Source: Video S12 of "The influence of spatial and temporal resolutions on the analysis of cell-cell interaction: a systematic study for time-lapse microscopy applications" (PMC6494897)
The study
The authors ask how pixel size and frame rate affect automatic cell tracking and the measures of motility and cell-cell interaction taken from it, using simulated videos and real co-cultures in microfluidic chips.

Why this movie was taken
It is one of seven cropped regions (S12-S18) from the comparative (treated) chip experiment; S6-S11 are the control. Human HER2+ breast cancer cells (BT474) and immune cells (PBMCs from healthy donors), seeded 1:10, are embedded in a 3D collagen I gel. The text used here does not name the treatment. Cells are unlabelled; this is transmitted light, grey only, single panel. Each crop is centred on one target cancer cell. Images were acquired every 20 s for 3 h at 0.454 µm/pixel (301 pixels would be about 137 µm if the crop was not rescaled, which is unsure). The file has 541 frames, matching 3 h. No printed clock or scale bar.

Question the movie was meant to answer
How do immune cells move around the central cancer cell, and which come near it and for how long?

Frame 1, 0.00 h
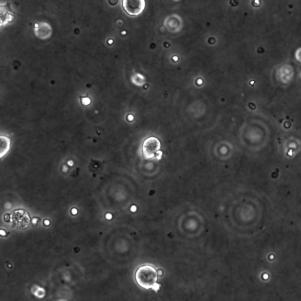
This is a small tumour-immune ecosystem: HER2+ BT474 breast cancer cells and donor PBMCs (mostly T cells, with B cells, NK cells and monocytes) share a 3D collagen I gel. In such gels, leukocytes are known to crawl in an amoeboid way, pushing out actin-rich fronts and squeezing between fibres, while rounded carcinoma cells move little. An immune cell that touches a target may pause, and an NK or T cell that recognises it can form a synapse and deliver perforin and granzymes. The movie asks which cells reach the central cancer cell and how long they stay; the treatment is not named here, so I assume no mechanism for it.

At the start, the central cancer cell is round, with a sharp refractile border and a textured interior, suggesting an intact membrane. A small bright lobed body sits against its flank, probably an attached immune cell, though a bleb is possible. The large cell below carries similar small bodies, and a rough, granular cell to one side, perhaps damaged, has several small round cells beside it. Most other presumed leukocytes are compact and isolated, without obvious polarity. Ringed, blurred cells lie at other depths, so apparent proximity need not mean contact.

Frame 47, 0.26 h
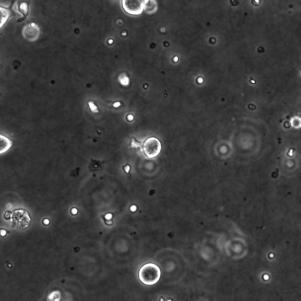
The body on the central cancer cell now looks like a motile immune cell, which weakens the bleb reading. It crawls roughly halfway round the target's edge, flattens against its flank, then spreads a thin, ruffled front into the gel while its rear still seems to touch. This is contact-guided crawling, probably driven by actin protrusion and renewed adhesion, rather than the stationary hold expected of a stable synapse. After at least 15 minutes of apparent contact, the target keeps a sharp border and textured interior, so no lysis is visible.

The large cancer cell below sheds its attached bodies by about 0.1 h, including a paler round one that slides out from beneath it, and stays smooth and round. Those contacts left no visible damage, though they began before the movie, so their length is unknown. Meanwhile a second, elongated leukocyte approaches the central cell from below, and another meets a neighbouring leukocyte before the pair separates. Many small round cells barely move, suggesting a mix of motile and resting, trapped or dead leukocytes.

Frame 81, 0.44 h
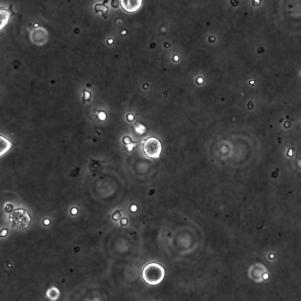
The central cancer cell keeps its first visitor, which moves over its surface before letting go. The ruffled cell gathers into a compact body beside the target by 0.27 h, spreads back onto the flank at about 0.30 h, overlaps the target's face by 0.34 h, and returns to the upper flank before pulling off near 0.42 h with a thin strand still toward the target. Allowing for doubtful contact near 0.28 h, it stayed for about 25 minutes, and its constant movement favours surface scanning over a fixed synapse.

The leukocyte from below does not engage. It passes outside the visitor as a thin, Y-shaped crawler, then rounds up and nearly stops a short way off, as if its actin protrusion had paused, until the departing visitor touches it. A third leukocyte passes a stationary one and travels more than two target diameters toward the target's upper edge, a directed path that could reflect attraction or chance. Farther away, two leukocytes meet, overlap and part within minutes; one then turns back.

The target stays sharply bordered and textured, so no lysis is visible. Its new pointed corner, opposite the visitors, could be a bleb, a deformation or a hidden leukocyte's edge.

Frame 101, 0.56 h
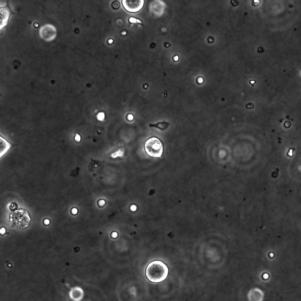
Leukocytes keep patrolling the central cancer cell rather than holding it. The upper visitor presses against the target's shoulder by 0.47 h and climbs onto its face by about 0.49 h, where a bright body keeps shifting for the rest of the interval. The simplest reading is that this one leukocyte overlies the target, though an internal change is possible. The pair beside the target overlaps, then splits near 0.53 h: a dark, tapered leukocyte skirts the target's shoulder without clear contact and crawls along the top, while its partner moves off the other way. Nearness therefore leads to engagement for one neighbour but not for these two.

Part of the neighbouring cluster crawls away. The target shows no lysis, and its pointed corner lasts the whole interval, favouring a stable deformation over a bleb, which usually retracts within minutes.

Crawling elsewhere is intermittent. The touching pair below polarises, separates within about a minute, then rounds up and stops; another leukocyte briefly contacts a stationary one and moves on.

Near the lower edge, a pale round cell moves out from under a small bright leukocyte that stays put, so that overlap probably was not firm attachment.

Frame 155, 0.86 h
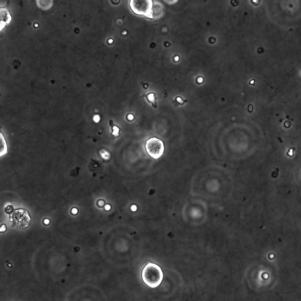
The central cancer cell sheds its last visitor, stays untouched through the rest of the interval, and then changes shape by itself. The bright body on its face leaves as a leukocyte: it reaches the flank, still joined by a narrow neck, then is a target diameter away three minutes later. That confirms the overlying-leukocyte reading. The target's pointed corner vanishes at the same time, so that corner may have been the visitor's edge or a dent it made. From about 0.76 h, however, the round target draws out a new point on its underside with no leukocyte visible there, and keeps it. Its own cortex or a collagen attachment can therefore probably shape it too. It stays sharply bordered, with no visible lysis.

The departing cell loops over the target without touching it again. The dark, tapered leukocyte touches a stationary cell, crawls on, then apparently returns to it before heading back toward the target, a searching path with brief pauses.

In the neighbouring cluster, leukocytes touch, overlap and separate. Below, a previously still leukocyte becomes motile, joins another and rounds up beside it for about nine minutes, so some quiet cells are resting rather than dead. The large cancer cell below turns oval while only a defocused leukocyte, probably at another depth, passes beside it; cortical contraction may be responsible.

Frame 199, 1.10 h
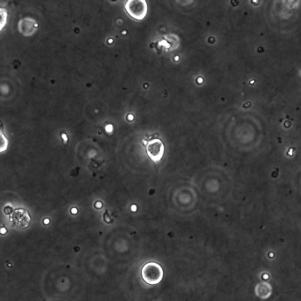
The central cancer cell's untouched spell ends. A leukocyte from the neighbouring cluster reaches its flank by 0.94 h, trailing a thin tail, probably a uropod, then flattens and wraps around the lower flank. A second, ruffled leukocyte brushes a stationary cell and crawls down toward the target's shoulder, where leukocyte processes remain at the end. The two overlap there, so I cannot tell who stays. Contact has lasted about ten minutes and keeps changing shape, which suggests probing more than a fixed synapse. The target was already tapering before this contact, so these visitors did not start it; by about 1.05 h a thin process extends from the tip, away from them. The border stays sharp, with no visible lysis.

The second visitor had just met another leukocyte; they parted in opposite directions within minutes. One of that pair had left the target near 0.6 h, so this may be a return visit, but their overlap hides which. At the upper cancer cell, a pointed corner disappears as a leukocyte peels away, so some corners do go with contact.

Below, one of the resting pair polarises and crawls off after a long pause, and the oval cancer cell rounds up again, so its deformation was reversible. Pale, defocused cells travel in different directions, arguing against bulk flow; they are probably motile cells at other depths.

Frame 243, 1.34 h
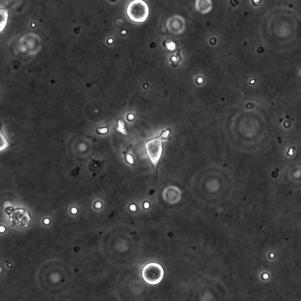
The central cancer cell is probed by two leukocytes at once, and its taper sharpens into a wedge. The overlapping visitors separate over its top, spread ruffled fronts on opposite sides by 1.26 h, then diverge. One stays joined by a narrow neck at 1.31 h and is free as a compact crawler by 1.34 h. The other slides down the opposite flank by 1.29 h, climbs back over the target's face, and still touches the shoulder at 1.34 h, which again looks like scanning. Target contact has therefore lasted over 20 minutes, though I cannot assign all of it to one leukocyte.

The thin process at the target's tip persists, pointing away from the visitors, while its bright edge dims. The target may be anchoring to collagen and flattening; visitors could add to the pull, but the taper began before they arrived. Early injury is possible, but its outline stays intact, without visible lysis. The process has no leukocyte at its end, so it is probably the target's own.

Nearby, a rounded leukocyte elongates toward the target. Below, the motile leukocyte touches one resting cell, crawls past a second and rounds up beside it, repeating the move-and-pause pattern.

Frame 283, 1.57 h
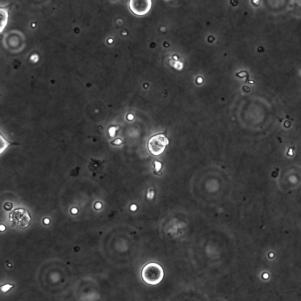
The central cancer cell proves able to reverse its shape change: it gives up its thin process and rounds by 1.57 h, keeping a sharp edge. That weakens both early injury and stable spreading as readings of the wedge; more likely its cortex contracted after adhesion was lost.

Both visitors return. The one that let go at its shoulder rounds the top, flattens there at 1.49 h and ends overlapping the shoulder, so contact is renewed rather than continuous. The other spreads a ruffled front, presses on the opposite flank by 1.42 h, slides to the tip and leaves below as a compact cell. The process is lost during this passage, so the leukocyte may have dislodged it, though coincidence is possible. No lysis is visible.

A nearby leukocyte loops away and returns to a neighbour. Another leaves the upper cluster as a stretched, thin crawler, bypassing the target. Below, one of the long-paused pair probably resumes crawling within the last two minutes.

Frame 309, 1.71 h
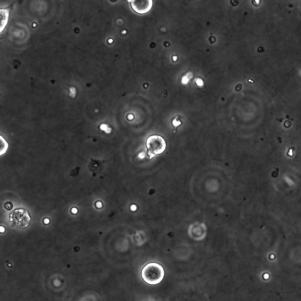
The central cancer cell exchanges one visitor for another, and its surface recovers. The shoulder leukocyte spreads over the top until 1.62 h, protrudes sideways by 1.64 h, then lets go and crawls away, ending roughly nine minutes of renewed contact. The compact cell below, which had just left, turns back, widens and presses onto the lower flank by 1.64 h. A third leukocyte separates from its neighbour, passes a stationary cell and reaches that flank. Two bodies lie there at the end, but their overlap hides who is attached.

Freed of its shoulder visitor, the target becomes smoothly round, with a sharp edge and no visible lysis. Its uneven top was therefore probably overlying leukocyte or local indentation, and serial, reversible probing still fits best.

Below, a pale leukocyte, probably the one that had resumed crawling, reaches the returning cell, then reverses and travels away past a still cell. In the upper cluster, two motile leukocytes converge from opposite sides on a stationary one, which the second may now overlie.

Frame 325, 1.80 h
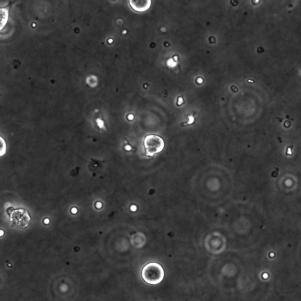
The central cancer cell sheds one of its two lower visitors while the other stays and spreads. Both leukocytes press on its flank until about 1.74 h. One then retreats with a thin process and is free by 1.78 h. The other extends a narrow protrusion into the gel at 1.77 h, draws it back and ends flattened against the target's underside, where a bright arc suggests it partly overlaps the target. Contact has lasted about nine minutes at this flank, but the visitor's changing shape still suggests probing rather than a fixed synapse. No lysis is visible.

Beside the target, a leukocyte stretches longer than the target's diameter, with a beaded, thin waist, then pulls in its tail and becomes compact. It probably squeezed through a tight collagen gap, the rear releasing last.

The upper cluster resolves the earlier overlap: a leukocyte emerges from the stationary cell by 1.73 h and crawls toward the target, while its partner moves up onto another stationary cell. Left of these, a leukocyte blurs into a ring as it travels, probably crawling in depth.

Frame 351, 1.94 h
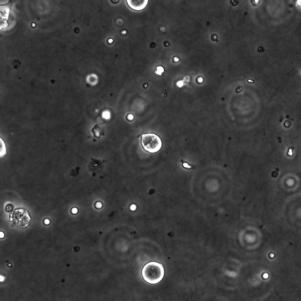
The remaining visitor probes the central cancer cell by crawling around it. From the underside it reaches the flank by 1.85 h, spreads over the upper shoulder at 1.87 h and raises a forked, ruffled process from the top at 1.89 h. By 1.92 h only a small process shows, and by 1.94 h no separate visitor is visible, so it may have left the focal plane or may overlie the target. A pointed corner at that shoulder could be its edge or a dent it left. The target keeps a sharp border, with no visible lysis.

Proximity does not guarantee engagement: after meeting a neighbour near 1.82 h, a leukocyte spreads thin, stretches and passes close beside the target without clear contact, travelling roughly three target diameters in six minutes. The visitor released earlier instead joins a leukocyte nearby, and they stay close for about five minutes before one spreads and the other rounds up.

In the upper cluster, a leukocyte leaves its stationary partner, then rounds up and pauses.

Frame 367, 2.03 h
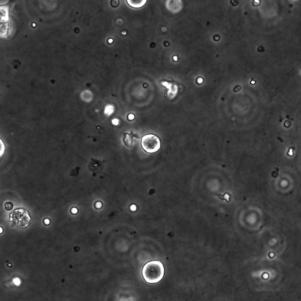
[2.03 h] The hidden visitor reappears and lets go of most of the central cancer cell. A ruffled process emerges at the pointed corner by 1.96 h, spreads into the gel, and by 2.01 h the leukocyte's body lies outside, tethered by a narrow neck. It then compacts and spreads again beside the target, leaving any remaining contact uncertain. The visitor had therefore probably overlain the target, and the corner was its edge or dent. If it is the same leukocyte, this visit lasted about 20 minutes, yet the target rounds up, sharp-edged, without visible lysis.

A second leukocyte stretches toward the target, comes close to the departing visitor near 2.00 h, then reverses and ends beside a neighbouring leukocyte, so its approach did not become engagement.

In the upper cluster, two compact leukocytes converge by 1.99 h, then ruffle and overlap as one branched outline; contact probably stimulates protrusion, though overlap could look similar. The leukocyte that bypassed the target crosses a defocused cell without pausing, probably at another depth.

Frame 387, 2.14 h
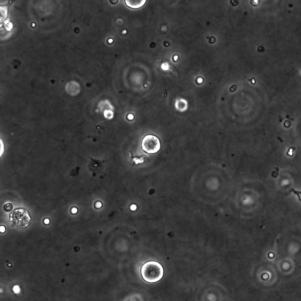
The central cancer cell loses its visitor completely, but the leukocyte stays close and circles it. By about 2.07 h it has pulled in its ruffled front and become compact, with a clear gap to the target. It then elongates and crawls past the lower flank with its body leading and a thin tail, probably a uropod, behind. By 2.14 h it has turned, spreading a new irregular front just beneath the target. Renewed contact is possible but not clear. The target stays round and sharp-edged, with no visible lysis, so the long visit left no lasting mark.

Leukocytes also probe one another briefly. The branched overlap in the upper cluster resolves into two rounded cells by 2.09 h; one then reaches a stationary neighbour while the other drifts toward the target's side. Near the target, a leukocyte touches a still cell, reverses within about a minute and joins its former partner; they stay together, one spreading at the end.

The bypassing leukocyte thins, branches and travels roughly four target diameters, still without stopping at a cell.

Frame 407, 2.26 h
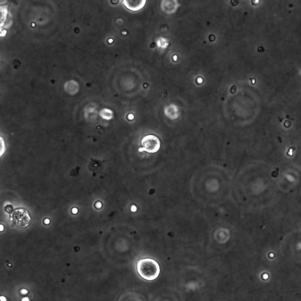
The leukocyte that had been circling the central cancer cell re-engages it. It first elongates and probes the gel beneath the target, then turns back, spreads near the lower flank by 2.20 h and presses onto that flank by 2.22 h. By 2.26 h only a small bright process projects outside, while a bright curved edge lies within the target's outline, so the visitor's body probably overlies or indents the target. If it is the same leukocyte, it resumed contact after a gap of roughly nine minutes, which supports serial probing by one cell as well as visits by different cells. The target keeps a sharp border, with no visible lysis.

The neighbouring pair rounds up in contact, then parts by about 2.24 h as one partner blurs and moves away, probably changing depth. Another leukocyte changes shape near the target without touching it, while one in the upper cluster leaves a stationary cell and ruffles.

The large cancer cell below becomes slightly oval again with no leukocyte attached, consistent with its own cortical contraction.

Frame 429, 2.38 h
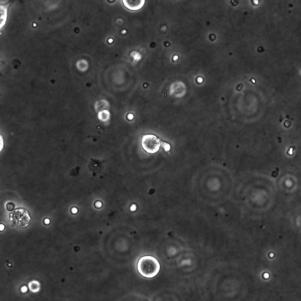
The visitor crosses the central cancer cell and emerges on the opposite side. Its process is drawn in from the lower flank by 2.28 h, and within about a minute a small pointed process appears at the upper shoulder on the same side. By 2.33 h a small process stands on the top, by 2.34 h it is at the far shoulder, and it swells into a body at 2.36 h that lies outside by 2.38 h, tethered by a narrow neck. This nearly continuous sequence makes one leukocyte crawling round and over the target the likeliest reading, with most of its body hidden for about five minutes. Contact has lasted roughly ten minutes, which favours surface scanning over a fixed synapse. The target stays sharp-edged, with no visible lysis.

The neighbouring pair's separation was brief: they touch again by 2.29 h, overlap with ruffled outlines, and stay together as the brighter partner rounds up. The ruffled upper leukocyte compacts, then resumes crawling.

Near the large lower cancer cell, two defocused leukocytes converge from different directions and meet by 2.36 h, again arguing against flow. That cancer cell rounds up, so its oval deformation was reversible.

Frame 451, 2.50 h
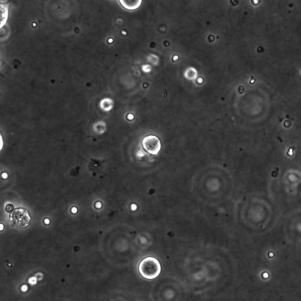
The visitor stays with the central cancer cell and crawls around its underside instead of leaving. From the narrow-necked position at 2.38 h it slides to the lower flank, spreads there by 2.42 h, then elongates and compacts beneath the target at 2.44-2.46 h, when contact is doubtful. By 2.48 h it spreads back against the target and ends as a ruffled cell at the opposite lower flank. Such repeated rounding and spreading suggests cycles of actin protrusion and adhesion, and again favours scanning over a fixed synapse. The target stays sharp-edged, with no visible lysis.

The neighbouring pair parts again: the dimmer partner blurs as it moves away, then sharpens, so it probably crawled in depth. In the upper cluster, two leukocytes meet by about 2.42 h, overlap, and remain together while shifting position; another reaches a stationary cell by about 2.46 h and stays beside it.

Below, the defocused pair separates within about two minutes and leaves in different directions, so that meeting was brief.

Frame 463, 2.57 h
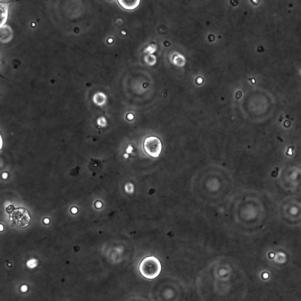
The central cancer cell's visitor finally backs away. It gathers into a compact body on the lower flank by 2.52 h, draws off over the next minute with only faint strands toward the target, and by 2.57 h stands clear as two lobes joined by a narrow waist, probably squeezing through a collagen gap. If this is the leukocyte that returned near 2.22 h, it stayed on or close to the target for about 18 minutes. The target becomes more teardrop-shaped, its tip pointing down with no visible leukocyte there, so its own cortex or collagen attachment is a likely cause. Its border stays sharp, with no visible lysis.

Leukocytes also sample one another. In the upper cluster, one apparently crosses its partner and emerges on the far side, while another leaves one stationary cell and overlaps a second within about two minutes.

Below the target, a compact, apparently resting leukocyte elongates and crawls toward it, again showing that quiet cells can be paused rather than dead.

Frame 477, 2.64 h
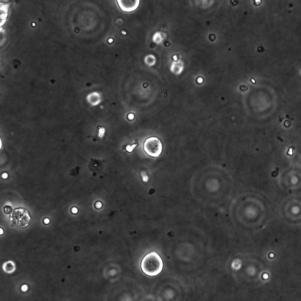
The central cancer cell's former visitor remains close but does not clearly re-engage. It draws its two lobes together by 2.58 h, forks at 2.62 h, then extends a thin process toward the target, probably actin-driven probing, with a gap still visible. The target's teardrop tip softens, so that deformation was reversible; no lysis is visible.

The leukocyte approaching from below comes close to this visitor by 2.61 h, then turns and crawls under the target without clear contact. Its approach therefore did not become engagement.

In the upper cluster, a larger leukocyte that had moved over a small bright cell backs out toward the side it came from by 2.64 h, after about five minutes of overlap, so it probed and retreated rather than passing across. Another pulls off its stationary neighbour and moves away.

Far below, a leukocyte crosses a still cell without stopping and passes a defocused one heading the opposite way, again against bulk flow. The large lower cancer cell grows a pointed top with no focused leukocyte attached, which probably reflects cortical contraction or collagen attachment.

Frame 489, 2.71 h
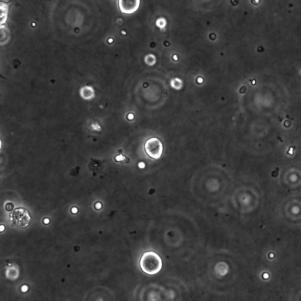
The central cancer cell exchanges nearby searchers without being clearly engaged. Its former visitor spreads into a ruffled, branched shape by 2.68 h, still holding a thin process toward the target. The body then crawls away and pulls the process in, ending farther off by 2.71 h, probably because the process found no lasting adhesion. The leukocyte that passed underneath turns back, reaches the lower flank by 2.68 h and rounds up there, apparently pausing with a narrow gap, so nearness still does not mean contact. The target tapers downward again with no visible leukocyte at its tip, supporting its own cortex or a collagen attachment; no lysis is visible.

In the upper cluster, the larger leukocyte frees itself from the small bright cell by 2.67 h and crawls on. A neighbouring overlap resolves into two leukocytes by 2.68 h, then appears as one body, so one may overlie the other or have changed depth.

The large lower cancer cell loses its pointed top, so that deformation was also reversible.

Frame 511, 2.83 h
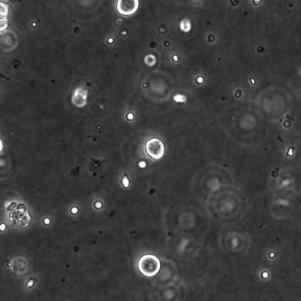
The central cancer cell loses its former visitor to the gel and remains without clear engagement. The visitor spreads thin branches at 2.73 h, then by 2.79 h draws into a long body with a thin trailing process, probably a uropod, pointing back the way it came. It pulls this in and becomes compact by 2.83 h, more than a target diameter away. The leukocyte at the lower flank stays round and almost still, so about nine minutes of proximity has produced no obvious spreading or synapse. The target's taper softens again, with no visible lysis.

Nearby, a leukocyte comes into focus, reaches a larger round cell by 2.75 h, draws back slightly, then overlaps it by 2.81 h. In the upper cluster, one leukocyte crawls toward the target while another moves away.

The granular, possibly damaged cell gains a second small body by 2.79 h; both flatten over its edge, suggesting arriving leukocytes, though a bleb is possible. In the corner below it, a resting leukocyte polarises at the end.

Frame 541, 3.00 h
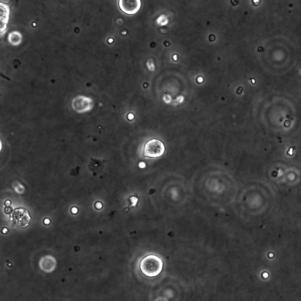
The central cancer cell ends the 3 h without visible lysis and without a clearly engaged visitor. Its underside flattens by 2.92 h and a lower corner forms by 3.00 h on the side of the round leukocyte, which stays almost still and separated by a narrow gap after some 19 minutes nearby. The new shape probably reflects the target's own cortex or a collagen attachment. The former visitor branches back toward it at 2.89-2.94 h, then withdraws farther away, so renewed probing does not become attachment.

The corner leukocyte crawls up between two stationary cells, turns near 2.94 h and ends close to the granular cell. That cell's small bodies shift sideways and round up off its edge, favouring leukocytes over blebs. Nearby, a leukocyte separates from its larger partner by 2.92 h, then overlaps it again. Above the target, another turns away and becomes two-lobed, probably squeezing through collagen, though two cells are possible.

Overall, contacts were mostly transient and repeated; slower killing cannot be excluded.

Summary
Motile leukocytes search the collagen gel, repeatedly touch a cancer cell, and usually move on. They alternate between compact, ruffled and stretched shapes, which suggests cycles of actin protrusion, adhesion and rear retraction. The central target already has an attached leukocyte at 0.00 h. It crawls around the edge, overlaps the face and pulls off near 0.42 h. Another climbs onto the target at about 0.47 h and leaves by 0.6 h. During the untouched spell that follows, the target draws out a point by itself. Two leukocytes then probe it from 0.94 h, separate and return. Contacts continue, with gaps, until one of two lower visitors leaves at about 1.76 h. The other, part of a contact that began by 1.64 h, scans the surface until about 2.03 h. Probably the same cell returns near 2.22 h, crosses the target, and backs away by 2.57 h. A round leukocyte then waits beside the target from 2.68 to 3.00 h without clear contact. The target reshapes and recovers several times, becoming wedge-shaped near 1.34 h and round by 1.57 h. It keeps a sharp border, with no visible lysis.

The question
The movie answers this partly. Leukocytes move intermittently, approach from several directions, circle or cross the target, and often return. At least four apparently touch it; the exact number is uncertain because identities are lost during overlaps. Visits last from a few minutes to about 25. Long spells run from 0.00 to 0.42 h, 0.94 to 1.34 h (two visitors), 1.64 to 2.03 h, and 2.22 to 2.57 h. The frames at 0.00, 1.10 and 2.50 h show visitors at the edge; at 1.94 h one is probably hidden, and at 3.00 h one is near but separated. Depth overlap limits contact times, and unlabelled cells hide immune subtype. This movie alone cannot show a treatment effect.

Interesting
Visitors keep changing shape while circling the target, and one probably returns after about nine minutes. This could be surface scanning without stable recognition. I am fairly confident of the scanning, less so of the identity. Labelled T cells, NK cells and monocytes, imaged in 3D with calcium and death reporters, would show who returns and whether activation or slower killing follows.

The central target begins to taper at about 0.76 h while no leukocyte touches it, and forms and loses other points without a visible visitor at the tip; the large lower cancer cell also changes shape reversibly. In one control region (S9), a target likewise becomes pointed, rounds up and grows a point again with no focused leukocyte attached, so such reshaping does not require the treatment. Cortical contraction or collagen attachment may be responsible; I am fairly confident that visitors do not explain every change. Myosin inhibition, actin labelling and collagen reflection imaging could separate these causes.

Several compact cells stay in place for the whole 3 h, while others pause for minutes and then crawl. Immobility may therefore mix resting, trapped and dead cells. The difference in behaviour is clear, its cause is not. Viability dyes, subset markers and a chemokine challenge could distinguish them.

